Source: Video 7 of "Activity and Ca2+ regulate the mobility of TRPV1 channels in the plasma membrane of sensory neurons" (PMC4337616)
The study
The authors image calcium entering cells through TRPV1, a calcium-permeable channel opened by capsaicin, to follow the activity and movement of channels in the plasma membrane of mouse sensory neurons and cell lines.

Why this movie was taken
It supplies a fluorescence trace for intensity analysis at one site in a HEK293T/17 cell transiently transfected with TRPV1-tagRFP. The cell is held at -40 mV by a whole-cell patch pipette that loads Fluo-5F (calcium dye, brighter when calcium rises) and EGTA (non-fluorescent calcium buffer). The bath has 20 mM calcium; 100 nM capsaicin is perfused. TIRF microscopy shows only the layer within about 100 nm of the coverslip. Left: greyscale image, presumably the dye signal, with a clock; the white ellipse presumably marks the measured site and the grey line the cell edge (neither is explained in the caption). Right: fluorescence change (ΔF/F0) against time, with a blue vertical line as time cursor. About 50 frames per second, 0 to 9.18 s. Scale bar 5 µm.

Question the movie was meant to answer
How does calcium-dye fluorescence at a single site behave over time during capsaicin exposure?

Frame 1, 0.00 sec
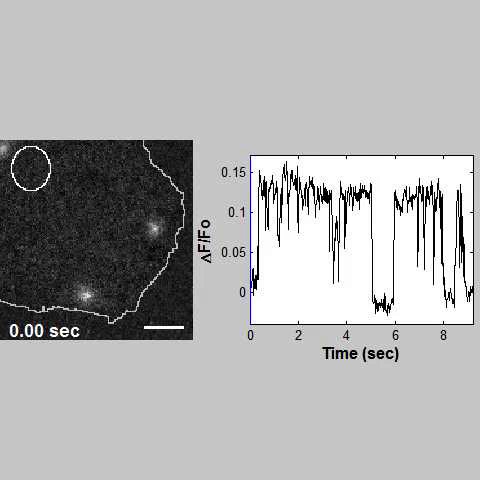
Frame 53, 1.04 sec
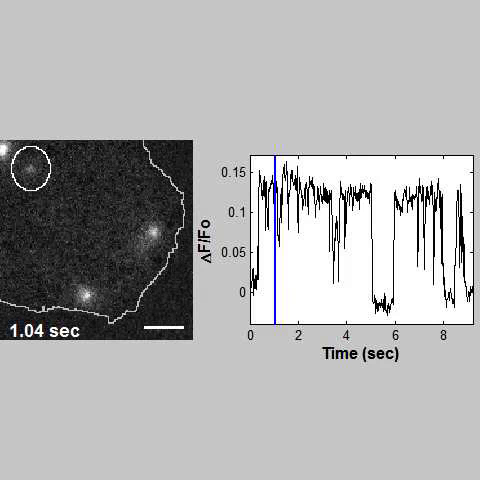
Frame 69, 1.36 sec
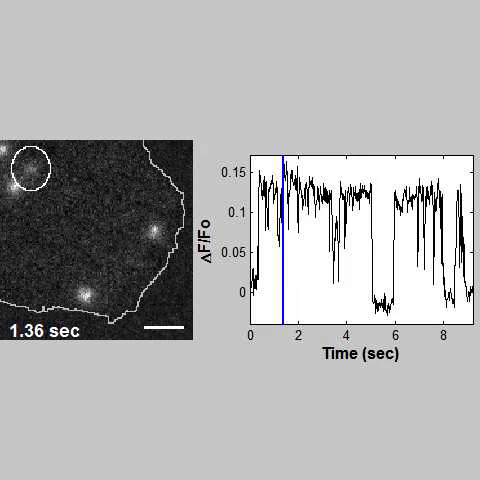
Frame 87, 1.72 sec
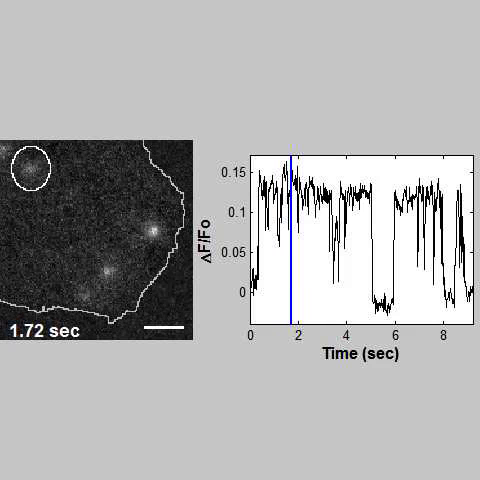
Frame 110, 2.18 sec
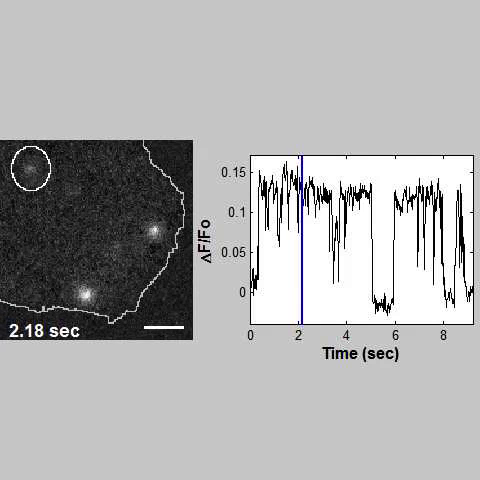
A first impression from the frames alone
One site moves between long-open, bursting, nearly silent and again long-open spells. Seen: it is nearly continuous to 1.70 s, bursts to about 2.4 s, is mostly lit to about 3.4 s, is reduced to brief flashes to about 7.7 s, then is mostly lit to the end. The side-margin source stays lit throughout. Inference: spells lasting seconds in constant drug suggest modal gating, slow changes in capsaicin occupancy among the four subunits, or a changing set of channels. Its late recovery argues against uniform desensitization of the cell.

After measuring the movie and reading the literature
A calcium hotspot alternates open, flickering and quiet spells
One calcium hotspot in one cell stays lit for seconds, flickers, goes nearly dark for four seconds and recovers; the paper plots the same kind of pattern at a neighbouring spot, and ordinary channel kinetics with several open and closed states can account for it.

TRPV1 is a calcium channel opened by capsaicin, and bright spots in this movie mark calcium entering near open channels. The first reader noticed that one spot near the lower cell edge passes through spells of differing activity.

The cause cannot be settled here: no channel count, dose series or long record exists for this site. What follows rests on one site in one cell, with 20 openings.

The spells are real. The spot is open in every frame until 1.70 s, bursts until 2.16 s with open probability 0.30, is open 98% of the time until 3.36 s, 6% until 7.66 s, and 87% afterwards. The open level is over ten times the dark level, control areas stay flat, no frames repeat, and other spots keep their own timing. One detail is wrong: the side spot goes dark briefly at about 0.7 and 1.2 s.

Is it one channel? The spot never doubles in brightness and keeps its width. In the last spell it wanders about 0.3 um and returns, while the side spot barely moves. That fits one slightly mobile channel. Against this, the quiet-spell flashes are mostly dimmer and sit about 0.15 um off; a swap of channel in the dark, or some unrelated flashes, cannot be excluded.

Does it need a special mechanism? A one-open one-closed channel cannot produce these spells. A stationary scheme with two open and two closed states can (p=0.11), which meets one of the first reader's own refutation criteria, though a simpler scheme preferred by BIC fits the spells poorly (p=0.019). Shuffling the measured dwells reduces clustering (p=0.006), a sign of memory; the ellipse site shows none (p=0.47), and the lower site was picked by eye. Modal gating, changing occupancy and extra states cannot be told apart. The late recovery argues against lasting, uniform desensitisation.

The source paper plots the same behaviour at the neighbouring ellipse site. The lower line of Figure 2B shows an opening, about 11-12 s nearly dark with a few flashes, then a long opening and bursting. Video 1 shows bursting and a long opening. The authors use these for amplitude and open probability; I found no analysis of spells. They also show brief TRPV1-independent events in these cells.

Patch recordings at 100 nM capsaicin show three open and four closed components and bursts near 0.8 s. Concatemers show that ligand number sets dwell times, and the published EC50 is about 110 nM. I did not find closures of a second or more in those tables. The observation is sound but of a known kind.

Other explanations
(1) True modal gating: about 13%. For: dwell clustering, p=0.006. Against: a stationary 4-state chain suffices; 20 openings in one record cannot separate hidden modes from extra states. (2) Channels arriving or leaving, or a second channel: about 12%. For: flashes 1.2 px off and dimmer, 0.3 um excursion at 7.7-8.7 s; the paper shows TRPV1 moves. Against: no doubled level, same width, smooth path returning to the first position. A swap during the dark spell is untested. (3) Some flashes are TRPV1-independent calcium events, shown by the paper in an untransfected cell as brief and spiky: about 25% for some flashes, compatible with any of the above. For: seven of eight last 1-2 frames and most are dimmer. Against: dimness is also expected when an opening is shorter than a 20 ms frame; same location to 0.15 um; the 0.10 s one reaches full level. It cannot explain the long spells. (4) Uniform lasting desensitisation: argued against by the late recovery and other lit sites; a local reversible calcium-dependent closure stays untested. (5) Focus, bleaching or display artefact: under 2%; other sites keep their own timing.

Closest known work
PMC4337616 (opened, source): nearest; Fig 2B plots the same alternation at a neighbouring site, without comment. PMC10760480 (opened): patch recordings at 100 nM capsaicin, three open and four closed dwell components, openings mostly in bursts, sodium burst time constant 0.83 s; cites Hui et al 2003 for capsaicin mainly shortening gaps between bursts. Differs: excised patch, monovalent ions, +70 mV; the closed components seen are at most tens of milliseconds, against 1.06 and 1.34 s closures here. PMC10318505 (opened): concatemers, each bound RTX lengthens openings and shortens closings; lists Hui 2003 on partial and full binding (title only, not read). PMC10616419 (opened): EC50 about 110 nM. PMC4508619: abstract opening only. Left as new: only that this particular site does it, with second-long closures and return to high activity in 9 s.

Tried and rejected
The first ellipse measurement used a wrong centre and was replaced. Searched for doubled amplitude or changed width as a sign of a second channel: none at the lower site. Checked repeated frames, saturation and shared drift: none explains the spells. One-open one-closed (p<0.001), one-open two-closed (p=0.001) and two-open one-closed (p=0.019) stationary schemes fit the spells poorly; two-open two-closed is not rejected. Consecutive-dwell correlations are not significant (p 0.08-0.27). Videos 4 and 6 gave no clean comparison.

